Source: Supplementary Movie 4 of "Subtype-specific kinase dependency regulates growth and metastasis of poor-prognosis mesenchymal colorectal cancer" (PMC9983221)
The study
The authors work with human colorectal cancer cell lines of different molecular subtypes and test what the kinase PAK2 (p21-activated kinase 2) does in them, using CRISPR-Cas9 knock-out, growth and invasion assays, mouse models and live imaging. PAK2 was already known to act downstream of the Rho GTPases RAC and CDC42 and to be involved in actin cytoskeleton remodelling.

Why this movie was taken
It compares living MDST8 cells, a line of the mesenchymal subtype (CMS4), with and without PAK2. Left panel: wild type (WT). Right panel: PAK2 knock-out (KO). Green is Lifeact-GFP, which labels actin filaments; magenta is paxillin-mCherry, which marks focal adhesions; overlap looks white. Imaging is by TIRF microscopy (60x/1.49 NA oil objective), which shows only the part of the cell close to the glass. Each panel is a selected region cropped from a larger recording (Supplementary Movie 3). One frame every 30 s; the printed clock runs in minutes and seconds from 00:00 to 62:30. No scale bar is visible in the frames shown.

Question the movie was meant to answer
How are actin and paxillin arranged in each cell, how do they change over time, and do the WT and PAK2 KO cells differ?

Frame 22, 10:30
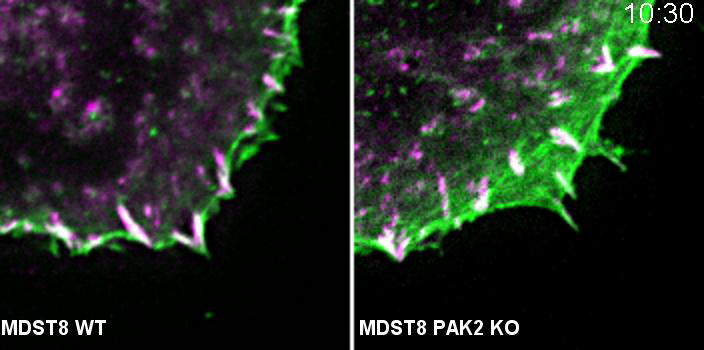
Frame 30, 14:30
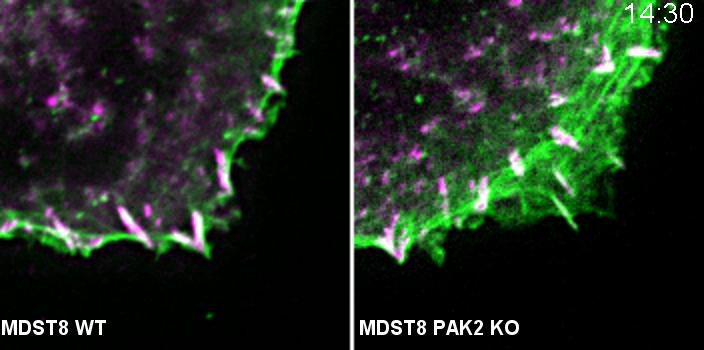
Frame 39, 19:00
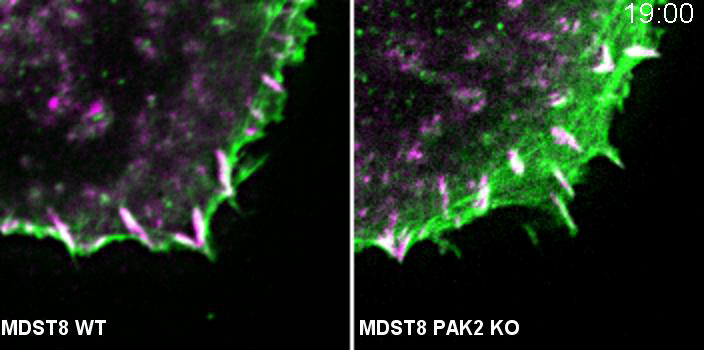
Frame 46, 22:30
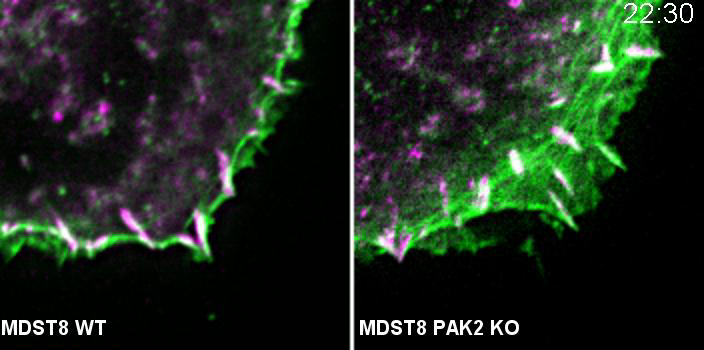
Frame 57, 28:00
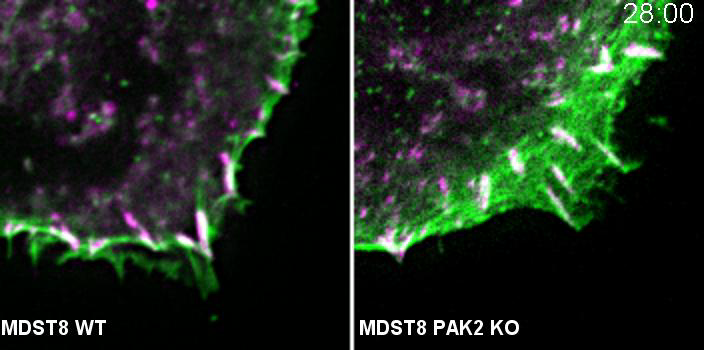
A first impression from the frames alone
Thin actin spikes become fixed, paxillin-filled adhesions during repeated sheet cycles. Frames: the lateral spike forms where an isolated actin patch kept touching the glass (frames 8-15). It stands alone with a faint paxillin tip by frame 18, then gains paxillin along its shaft after sheets pass over it (frames 43-51). The long corner spike also gains paxillin. A later spike beside the paired plaques appears with little paxillin (frame 86) and carries clear paxillin minutes later (frames 101-126), so the order is seen more than once. None is dislodged when the surrounding sheet withdraws. Established: in spreading fibroblasts, filopodial shaft adhesions mature when a lamellipodium advances and retracts over them (PMC4167701). Inference: KO sheets that look futile may each load paxillin onto spikes, so the cell moves its anchors outward without holding the sheet. No WT spike in this crop clearly completes this sequence.

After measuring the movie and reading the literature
Actin spikes become anchors with or without PAK2
In the few colon cancer cells filmed, some thin actin spikes at the cell edge gain an adhesion protein near their outer end and turn into longer anchors growing back toward the cell; this was seen in unmodified cells too, so it looks like a known general behaviour rather than an effect of losing PAK2.

The test that the sheet-loading idea needs did not support it, and its mechanism cannot be tested here. Across three KO spikes, sheet level did not predict paxillin gain in any (rho 0.16-0.26, p 0.60-0.78). Split by bouts, two of three gained mainly beside a sheet, but the bottom spike gained as much while bare. One, the lateral spike, faded from 96 to 55 over a bare spell and recovered when covered. Soluble paxillin in the sheet could contribute, and TIRF cannot see a sheet lifted off the glass.

What is seen: 7 selected spikes in 3 cells gained lasting paxillin, 4 in one MDST8 KO cell, 1 in an MDST8 WT cell and 2 in a Hutu-80 WT cell. Failed spikes were not counted, so no success rate follows. The clearest is the KO bottom spike: actin about frames 82-83, a faint tip dot about 85-89, then a paxillin streak lengthening from 6 to 41 px by frame 126. KO does not drift and overall red dims.

The reported order holds clearly for only one of four KO spikes. The lateral punctum (frames 11-13) precedes its bare spike (16-18), so it probably formed in a touching patch and was exposed by retraction. The corner and fourth spikes had tip signal at frame 1.

The claimed WT absence fails. A WT spike in the same movie rises from red 26 at frame 66 to 137 at frame 90, then eases to 83 at 126. In Hutu-80 WT a patch arises on an isolated filopodium at frame 42 with no sheet visible over it, and grows and slides inward to join the cell. Not every distal end is fixed: that one moved from 68 to 45 px, and the fourth KO spike's distal signal fell late. An automated count missed known KO cases and is discarded, so WT and KO rates are not compared.

The paper reports fewer, more stable filopodia and more lamellipodia in KO; Fig. S3C prints stills of this region, but no passage found describes the conversion. The nearest paper, PMC4167701, already shows tip-near clusters elongating rearward and maturing with lamellipodial cycles; PMC5146291 shows filopodial adhesions preceding focal adhesions in breast cancer cells.

Verdict: real, probably ordinary filopodial adhesion maturation, not confined to PAK2 loss. Only its occurrence in these lines, and in one PAK2 KO cell, is left as new.

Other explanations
(a) Each sheet passage loads paxillin (first reader). The needed test, rise only during sheet passages, did not support it: 0 of 3 KO spikes showed sheet level predicting gain (rho 0.16, 0.19, 0.26; circular-shift p 0.78, 0.69, 0.60), and the bottom spike gained +48 in 15 bare frames v +40 in 28 sheet frames. Lateral rose 44 to 55 while bare at 16-21. For it: 2 of 3 gained mainly in sheet frames (lateral +60 in 64 v +9 in 57 bare; corner +54 in 59 v -5 in 67), and 1 (lateral) faded bare and recovered when covered. Lag peak rho 0.80 lateral, 0.64 corner, 0.40 bottom, gain leading sheet by 2-3 frames, is expected if signal oscillates in step with the sheet, from real binding, soluble paxillin or background error; these cannot be separated. One Hutu-80 WT spike reached red 133 at frame 42 and 249 at 50 with no sheet visible over it, apart from a small green patch beside it at frame 46. TIRF cannot see a sheet lifted off the glass, so 'bare' is not proof of absence. About 20% as a promoter, under 10% as a necessary step.
(b) Retraction fibres on sheet-born adhesions: about 25% for lateral, unresolved for corner and fourth spike (both left-censored), about 10% for bottom.
(c) PAK2-KO-specific: about 5% that it occurs only in KO (3 WT spikes in 2 WT cells convert); a rate difference is untested.
(d) Drift, bleed-through or display artefact: under 5%.

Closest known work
Nearest: PMC4167701 (opened): beta3-integrin clusters start near the filopodium tip, elongate rearward, are overrun by the lamellipodium and mature during its cycles; it also cites paxillin in fish-fibroblast filopodia and keratinocyte filopodial adhesions enlarging. Same: tip start, rearward growth, nearby sheet cycles. Differs: fibroblasts, integrin marker, faster, and the sheet role tested by blocking MLCK, which this movie cannot do.
PMC5146291 (opened): in MDA-MB-231 cells under TIRF, adhesions begun at filopodial tips or shafts precede focal adhesions as the membrane advances; talin and MYO10 markers, no PAK2.
PMC6689027, PMC5651867 (openings only): leads, not opened.
Left as new: only the occurrence in MDST8 and Hutu-80 cells, and in 4 spikes of one PAK2 KO cell.

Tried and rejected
An automated detector of new outside adhesions gave MDST8 WT 6, KO 1, Hutu-80 WT 5, Hutu-80 KO 2; its only MDST8 KO hit does not match the known spikes, so it failed its positive control and its counts are not used as rates. The sheet-gain correlation came out negative; the lag peak was rejected as evidence of loading. Not run, and not possible with one or two cells per panel and separately scaled displays: WT v KO rate, conversion fraction. The sheet test was not run on the fourth KO or the WT spikes. No tool calls remain for further tests.

